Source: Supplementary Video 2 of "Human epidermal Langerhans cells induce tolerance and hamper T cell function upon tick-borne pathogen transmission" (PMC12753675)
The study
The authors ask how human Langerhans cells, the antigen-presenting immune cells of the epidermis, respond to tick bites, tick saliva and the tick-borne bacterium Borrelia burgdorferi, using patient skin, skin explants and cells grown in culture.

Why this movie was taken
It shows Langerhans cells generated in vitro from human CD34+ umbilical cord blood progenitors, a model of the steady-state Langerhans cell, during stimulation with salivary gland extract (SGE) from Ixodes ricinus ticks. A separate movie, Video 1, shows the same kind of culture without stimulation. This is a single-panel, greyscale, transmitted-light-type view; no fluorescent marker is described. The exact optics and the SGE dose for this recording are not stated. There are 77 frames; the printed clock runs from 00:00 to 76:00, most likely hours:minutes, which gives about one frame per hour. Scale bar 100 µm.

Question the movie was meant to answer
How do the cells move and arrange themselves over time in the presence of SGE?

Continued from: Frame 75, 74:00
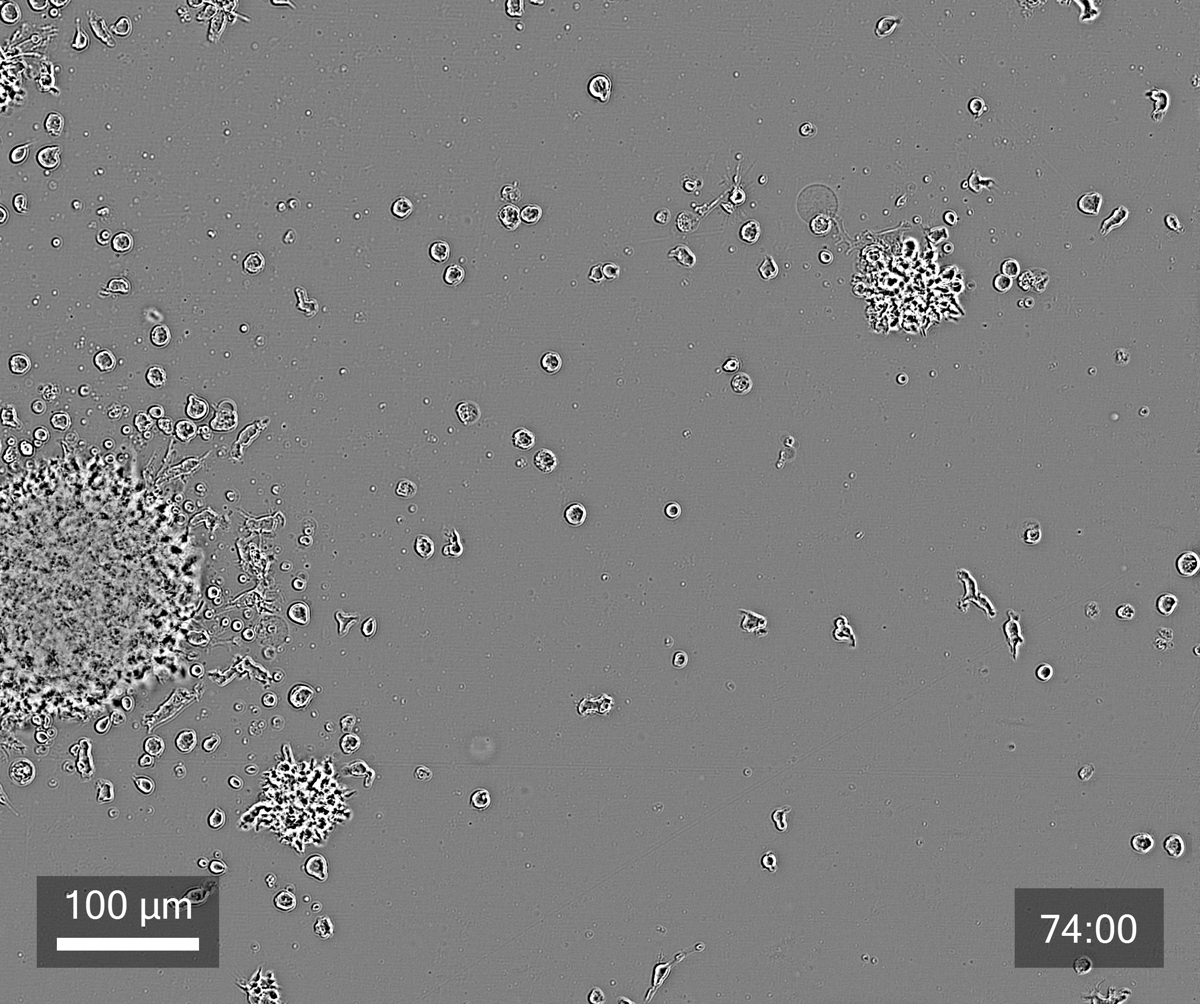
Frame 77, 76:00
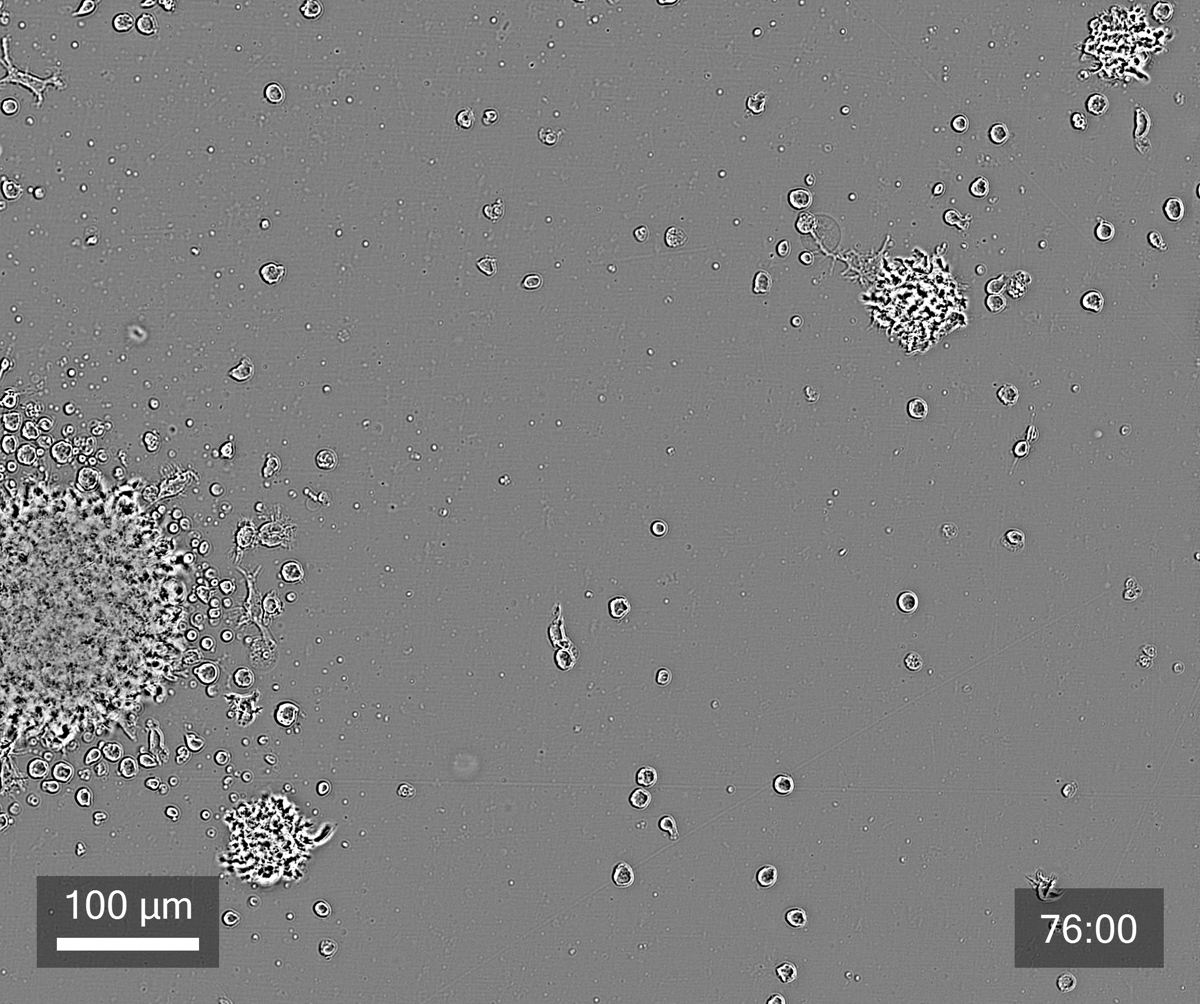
The Langerhans cells end the recording with cohesive aggregates persisting among sparse, still mostly single cells. The large aggregate neither moves nor grows: after removing a field shift of about 17 µm, its position and its height near 190 µm are unchanged. Beside it the freed cells stay flattened and separate, one stretched over about 70 µm, but the long arms at the upper rim have largely gone. Outward pulling is therefore recurrent, and does not steadily dismantle the mass.

The lower group barely moves for an hour, then crawls about 20 µm away as it rounds up, keeping one outward process. The far-side group remains cohesive while a branched, thin strand, roughly 50–60 µm long, links it to a small cell nearby, probably another tether. A third compact group, about 65 µm wide, has crawled in already assembled.

Open areas have thinned to about 65–75 cells, from about 90 at 74:00. The unstimulated culture also clusters, but by this hour its aggregates have merged into one body over 400 µm high and crowded cells cover the plastic around it. Failed expansion, death or emigration with the extract could explain the contrast, but so could its far smaller starting aggregates, so one field of each cannot decide; maturation would need markers.

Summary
The Langerhans cells, grown without keratinocytes to anchor them, balance three activities: crawling, holding to each other (probably through E-cadherin) and gripping the plastic. At 00:00 most are single and round, beside one aggregate about 150 µm wide. From 01:00–05:00 many polarise and crawl, making brief contacts. Compact groups become more numerous by 25:00, mostly by moving in already assembled; some persist, while looser gatherings break up within hours. Two large aggregates probably fuse at 34:00–35:00, and the free edge then draws back about 45 µm. The joint mass rounds up and its visible height reaches about 190 µm by 62:00, then plateaus, although part lies out of view. Cells in the open field rise from about 150–170 to about 200–215 by 10:00–30:00, then fall to about 135 at 62:00 and about 65–75 at the end. From about 62:00, rim cells stretch onto the plastic; some separate by 74:00, without dismantling the mass. At 76:00 the large aggregate and three compact groups coexist with sparse single cells and a collar of loose cells and small round bodies.

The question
The movie answers it partly. In the presence of SGE, the cells stay motile yet become arranged around fewer, larger, lasting aggregates: compare the dispersed field at 00:00, the many small groups at 29:00, and the large mass with sparse singles at 68:00–76:00. The route is mainly group movement and probable fusion; single cells being absorbed was never clearly seen. None of this needs SGE: in the unstimulated Video 1, cells also polarise within an hour, a small aggregate joins a larger one by 03:00–05:00, two large ones that touch at 15:00 are one body by 20:00, loose cells crowd the rims, and spread, branched cells are common. Large clusters are also normal in such CD34+ cultures (PMC11876179). The clearest contrast is cell abundance: the unstimulated field fills until crowded cells cover it by about 50:00–60:00, around a merged mass over 400 µm high, whereas the SGE field thins. That could reflect reduced expansion, death or emigration, but Video 1 began with three much larger aggregates, so one field of each cannot prove an SGE effect. Matched seeding, replicate fields and viability and maturation markers are needed. Hourly frames prevent reliable single-cell tracking.

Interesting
First, compact groups move as units. One covers about 80–85 µm between 67:00 and 68:00, and groups of constant size at 13:00–17:00 and 25:00–28:00 probably step 160–270 µm per hour, mostly in the same direction. Collective crawling and passive carriage by flow could both contribute. I am fairly confident about the movement, but not its mechanism; frames every few minutes with inert beads to report flow, and E-cadherin or integrin blockade, would test it.

Second, a few cells spread strongly and stretch away from the aggregate (62:00–67:00, 72:00–74:00). They could be maturing Langerhans cells or another myeloid type, and similar cells in Video 1 show that they are not specific to SGE. The spreading is clear, the identity unknown; staining for langerin, CD1a, CD14, CD83 and CCR7 after imaging would separate these.

Third, small round bodies, many well below cell size, become numerous beside the large aggregate's outer rim from about 68:00 to 76:00, while the open field loses cells. They may be apoptotic fragments, perhaps because a thick mass limits oxygen and nutrients, or shed vesicles. The increase is visible, but its cause is a guess; live caspase and annexin V reporters, with a hypoxia probe, in cultures with and without SGE, would test it.

